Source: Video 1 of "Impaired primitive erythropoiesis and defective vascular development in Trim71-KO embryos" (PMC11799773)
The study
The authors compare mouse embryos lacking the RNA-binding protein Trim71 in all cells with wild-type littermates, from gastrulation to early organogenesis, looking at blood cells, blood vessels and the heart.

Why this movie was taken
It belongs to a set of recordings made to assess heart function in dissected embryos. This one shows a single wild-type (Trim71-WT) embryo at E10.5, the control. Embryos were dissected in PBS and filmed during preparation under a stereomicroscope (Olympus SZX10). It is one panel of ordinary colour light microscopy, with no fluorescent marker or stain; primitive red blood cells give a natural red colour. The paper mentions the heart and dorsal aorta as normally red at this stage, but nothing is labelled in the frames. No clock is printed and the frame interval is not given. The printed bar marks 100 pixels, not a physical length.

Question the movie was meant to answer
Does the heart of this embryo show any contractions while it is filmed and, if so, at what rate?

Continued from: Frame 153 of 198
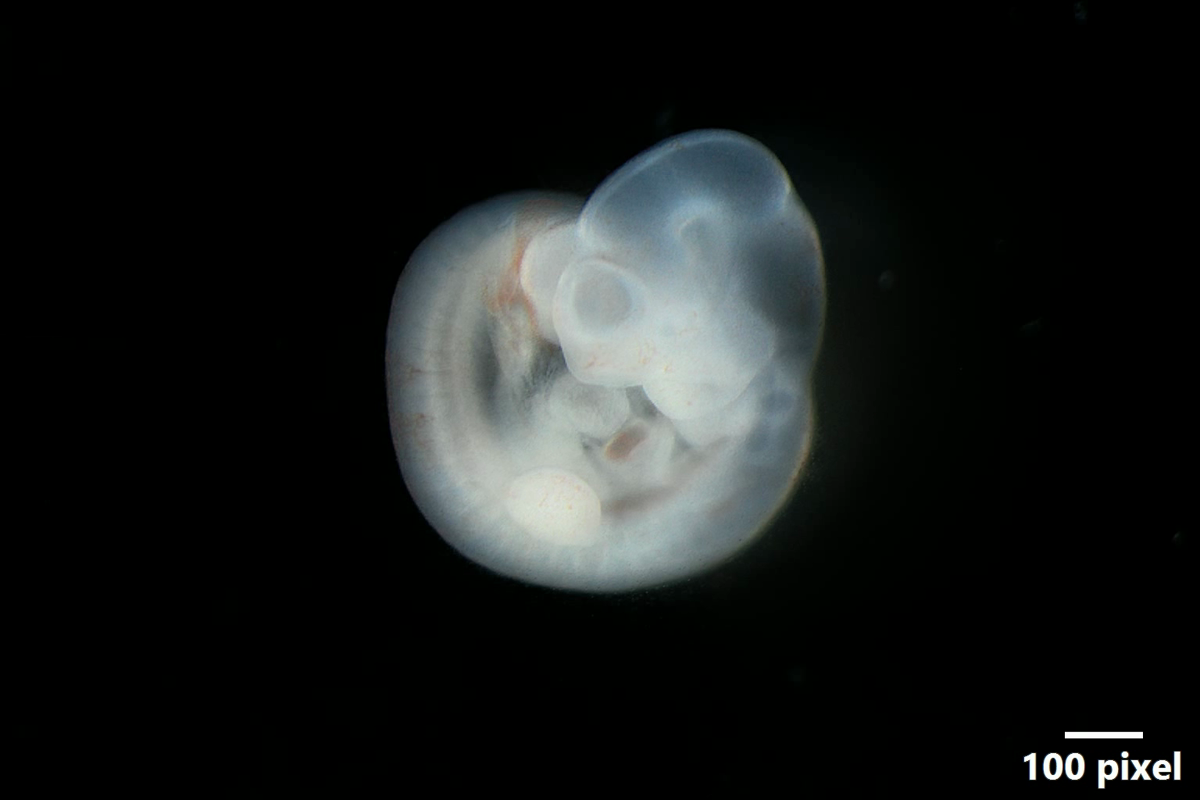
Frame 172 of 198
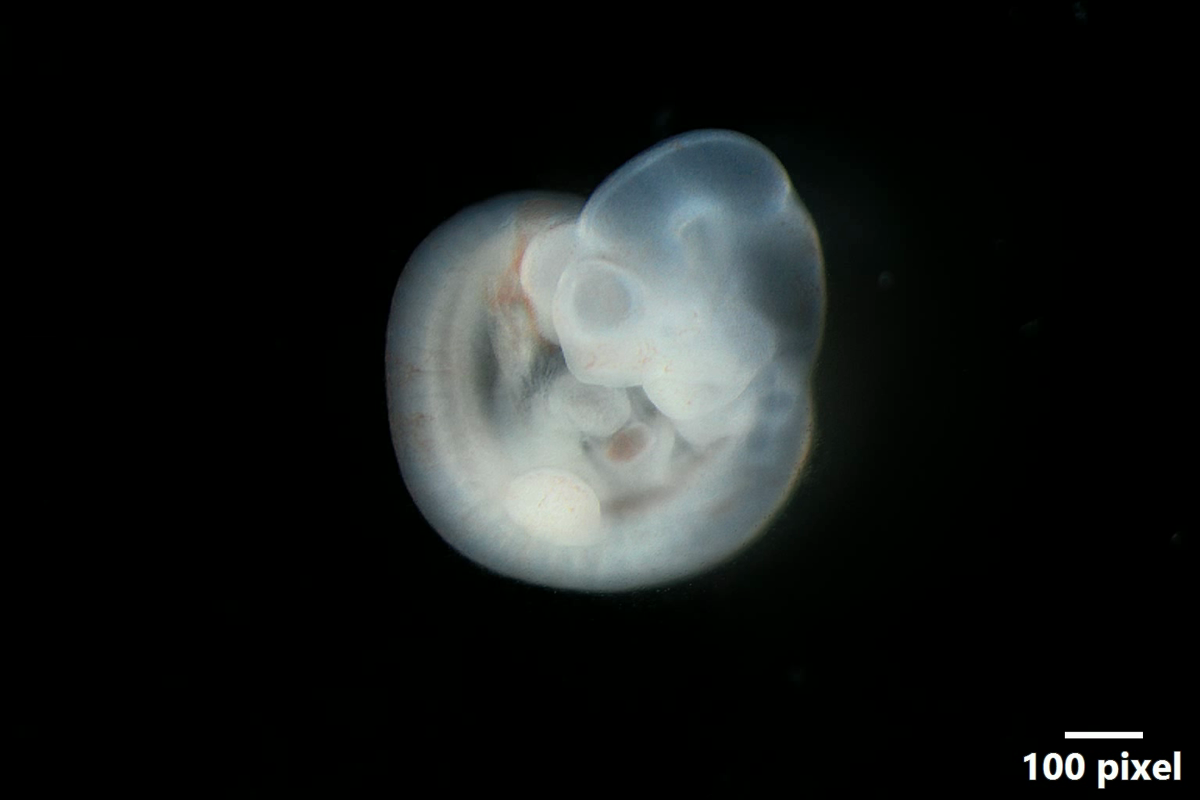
The atrium starts its fourth contraction, after a long diastolic rest in which the relaxed ventricle stayed almost unchanged and the atrium slowly topped up. The presumed atrium keeps its tapered blood pool through about frame 169, broadening a little as venous blood enters. By frame 172 the pool is a shorter, rounder and more evenly red oval, its lower end drawn in and a pale rim showing along its upper side. The ventricle becomes slightly smoother and fuller toward the atrium, so some blood may already be entering it.

The ventricle's near-stillness from about frame 153 to 169 suggests that passive filling was largely over once it had recoiled, leaving the atrial squeeze to add the last portion. Pacemaker cells were probably depolarising slowly toward threshold meanwhile, which cooling would prolong.

Atrial onsets near frames 38, 84, 126 and 171 give intervals of about 42 to 46 frames, so pacing stays fairly steady. The resting atrial pool is again smaller and paler than in the rest before, and blood has spread further beside the caudal body, so the heart is probably pumping less blood each time without slowing.

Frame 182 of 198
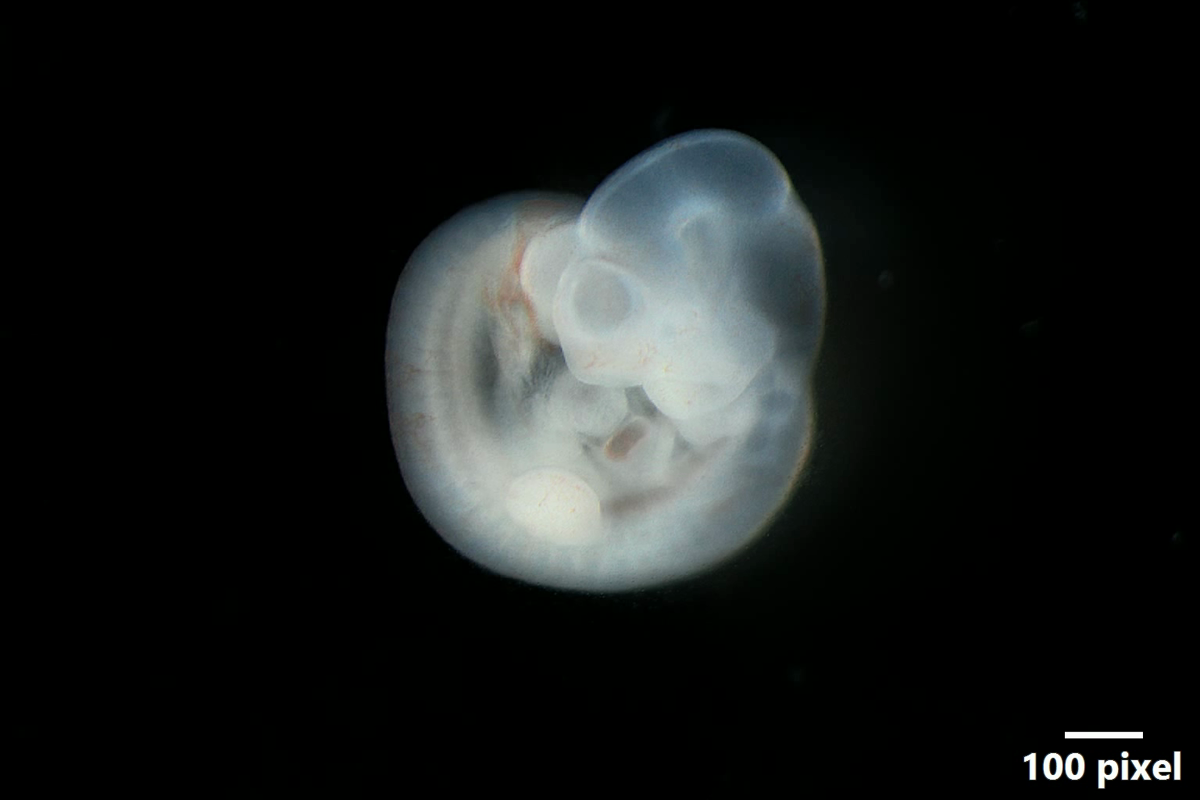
The heart completes its fourth beat, again with the ventricle contracting straight after the atrium. The presumed atrium's blood pool slims and dulls to its smallest by about frame 175, having lost about 40 per cent of its area. By frame 177 the ventricle is drawing in from its broad oval and the pool is already lengthening. By frame 182 the atrium is a long, red oblong, greyer at its upper end, and the ventricle is a compact bulge with a dusky centre and a wide gap beside the face.

Atrial emptying takes only a few frames, and most refilling occurs while the ventricle shortens. This again fits ventricular pull on the shared canal helping venous inflow, though backflow could contribute. The dusky centre may be infolded muscle or blood left after partial ejection.

Atrial minima near frames 41, 87, 131 and 175 are 44 to 46 frames apart, so over four beats neither pacing nor atrioventricular conduction visibly fails. As an illustration only, recording at 15 to 30 frames per second would mean roughly 20 to 40 beats per minute, slow beside the 109 and 124 per minute measured in culture at E9.5 and E12.5 (PMC3229565).

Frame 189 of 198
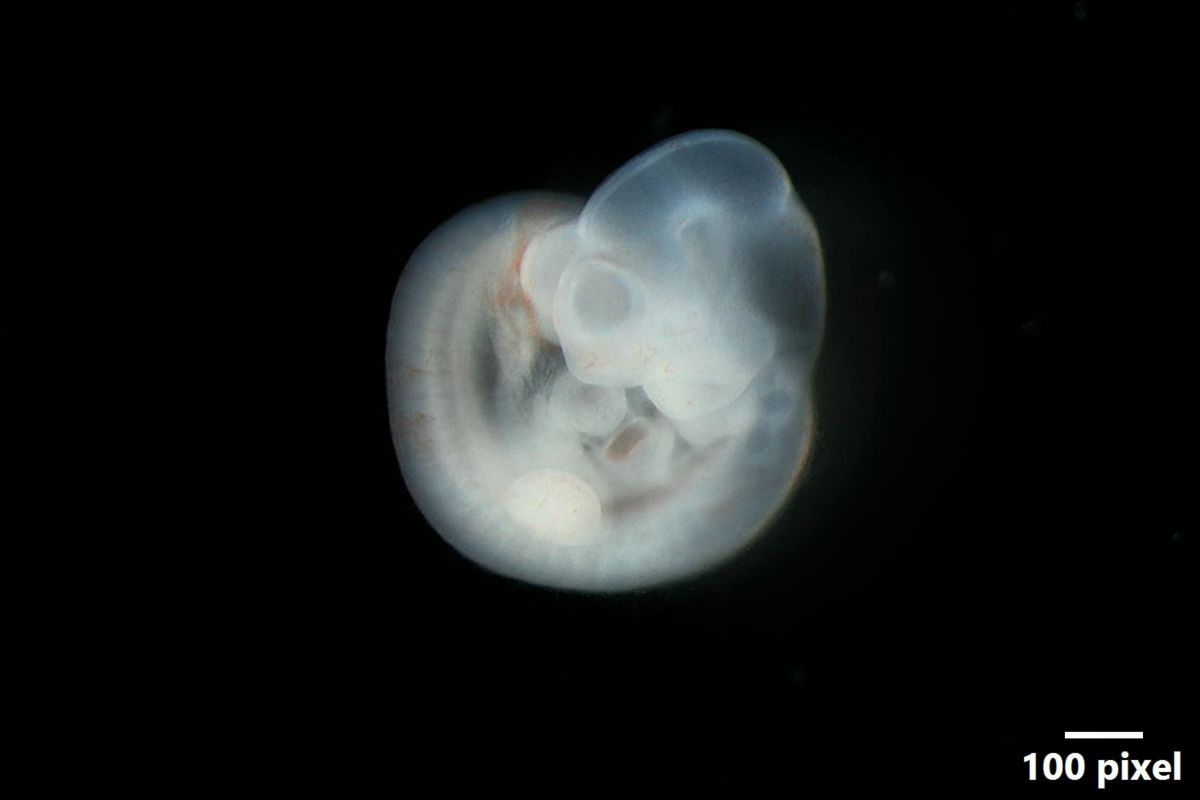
The ventricle stays contracted, or at least has not yet re-expanded, while the atrium rests nearly full, so the heart is in the same late part of its cycle as near frames 54, 99 and 141. The ventricle remains a compact, round bulge with a dusky centre and a wide gap beside the face. Its outline looks rounder and clearer by frame 189, but a small gain in image sharpness could account for that. The presumed atrium's blood pool keeps its steep oblong shape, greyer at the upper end, with no further gain, so venous inflow has nearly stopped or is balanced by loss.

This is the fourth such hold after a ventricular contraction, so it is a regular phase of this slow beat rather than the heart stopping. Slow calcium clearance in cooled muscle probably keeps cross-bridges attached, though unchanged shape cannot show tension directly. Earlier relaxations near frames 58, 104 and 147 predict the next around frame 192.

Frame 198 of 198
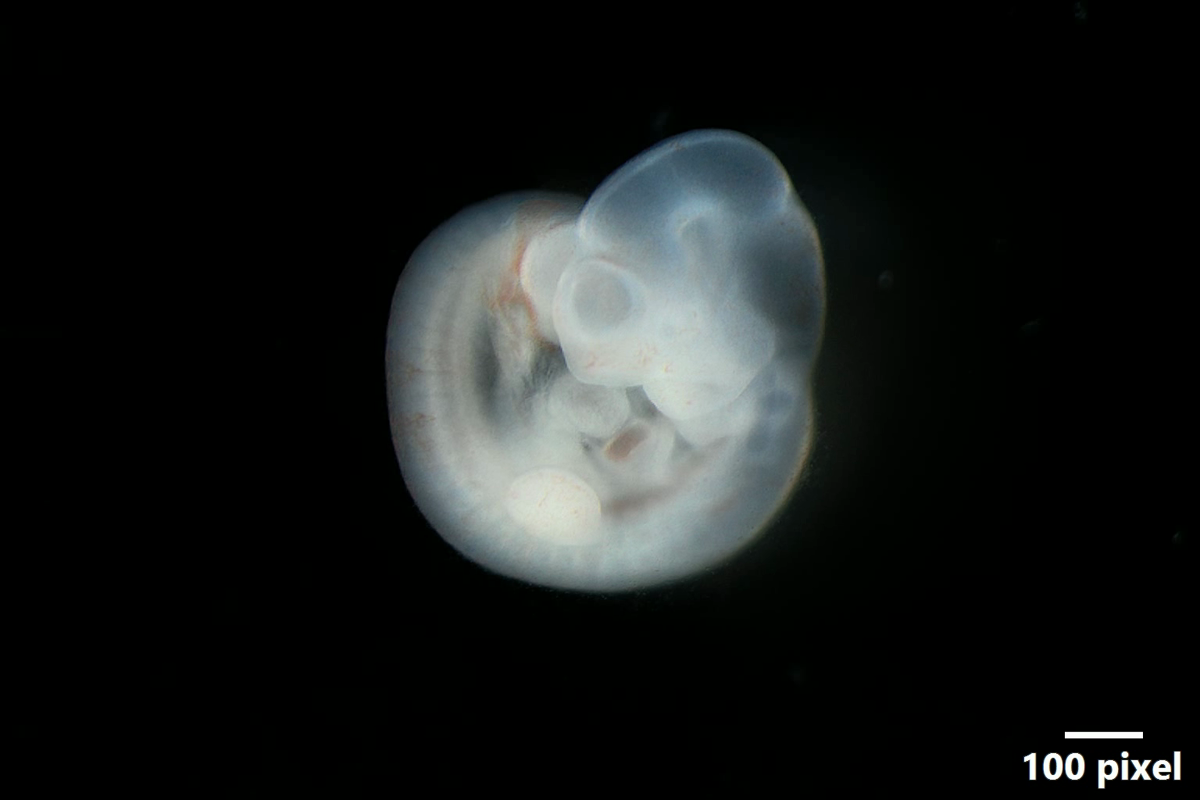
The ventricle relaxes for the fourth time, at the predicted frame 192, and probably begins passive filling. Between about frames 189 and 195 it spreads from a compact, round bulge to a broader oval whose margin lies closer to the atrium, and its dusky centre becomes diffuse. The presumed atrium's blood pool shifts to a slightly flatter, tapered oblong but stays red and well filled, so ventricular recoil drawing on the shared canal fits better than an atrial squeeze.

Relaxations near frames 58, 104, 147 and 192 are 43 to 46 frames apart, matching the atrial spacing. This control heart therefore contracts rhythmically, with four complete atrium-then-ventricle beats and a mean cycle of about 45 frames. The recording stops in diastole, before a fifth atrial contraction.

Blood beside the caudal body now forms a clear streak reaching along the groove between trunk and head, while the atrial pool is visibly paler than at the start. The rhythm has outlasted a steady loss or shift of blood, so pacing does not depend on a full heart here. Beats per minute need the frame interval, and forward flow into the aortae is not shown. Cooling and low calcium remain guesses for any slowness.

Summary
The E10.5 heart works as two pumps in series: a pacemaker near the venous inflow probably triggers the atrium, and excitation then crosses the atrioventricular canal to the ventricle. Haemoglobin in primitive erythrocytes makes atrial filling and emptying visible; the chamber identities are inferred from position and behaviour.

The atrium starts to contract near frames 38, 84, 126 and 171 and is smallest near 41, 87, 131 and 175, losing about 35 to 40 per cent of its visible blood area each time. The ventricle bulges and darkens slightly as the atrium empties, then contracts and pales within a few frames (complete or nearly so by about 47, 91, 135 and 182) while the atrium refills. The ventricle then stays compact and re-expands near frames 58, 104, 147 and 192, before a diastolic rest. The same re-expansion at about frames 9 to 16 ends an earlier beat, so the recording opens in a late contracted phase. It stops in diastole at frame 198, before a fifth atrial contraction. Across the beats the resting atrial pool becomes smaller and paler, while blood spreads steadily beside the caudal body.

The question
Yes, this wild-type heart contracts. Four complete atrium-then-ventricle beats are visible, best shown at frames 38–47, 84–91, 126–135 and 171–182, while the eye and forelimb bud stay in place. Contraction is answered clearly; rate only partly. Atrial minima are 44 to 46 frames apart, giving one beat per roughly 45 frames, or about 1.3 times the frames per second in beats per minute. At an assumed 15 to 30 frames per second this means 20 to 40 beats per minute, below the 109 to 124 measured in culture at E9.5 and E12.5 (PMC3229565), but the true interval is unknown. A markedly reduced rate has also been noted in freshly dissected E10.5 embryos (PMC7712379). In the paper's companion recordings, one Trim71-KO embryo shows no periodic heart movement and another beats about once per 100 frames, which would be a slower rate only if the frame intervals match. One control embryo cannot show what Trim71 does, and aortic outflow is not visible.

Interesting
The ventricle stays compact for about 13 of every 45 frames, with a dusky centre (frames 99, 141). The hold is clear, its cause uncertain. The centre darkens without becoming redder, so infolded muscle is at least as likely as blood left after partial ejection. Calcium imaging with pressure recording, in warm calcium-containing medium versus cool PBS, would test whether relaxation is slow.

Most atrial refilling coincides with ventricular contraction. The ventricle may pull on the atrioventricular canal and draw in venous blood, or blood may regurgitate past the cushions; retrograde flow through this region is documented in E9.0 mouse hearts (PMC7712379). The timing is secure, the mechanism open. Doppler ultrasound or optical coherence tomography could show flow direction.

From about frame 30 blood advances smoothly along the groove between the caudal body and the head, while the atrium's resting redness falls by about a quarter over four beats. Neighbouring tissue keeps its colour and position, so the redistribution is real. Its smooth course argues against pulsed arterial flow. Slow leakage or drainage from umbilical or yolk-sac vessels cut at dissection fits best, but the route from heart to streak is not seen. Tracking labelled erythrocytes with the heart beating or reversibly arrested, and with the cut vessels tied or open, would test this.

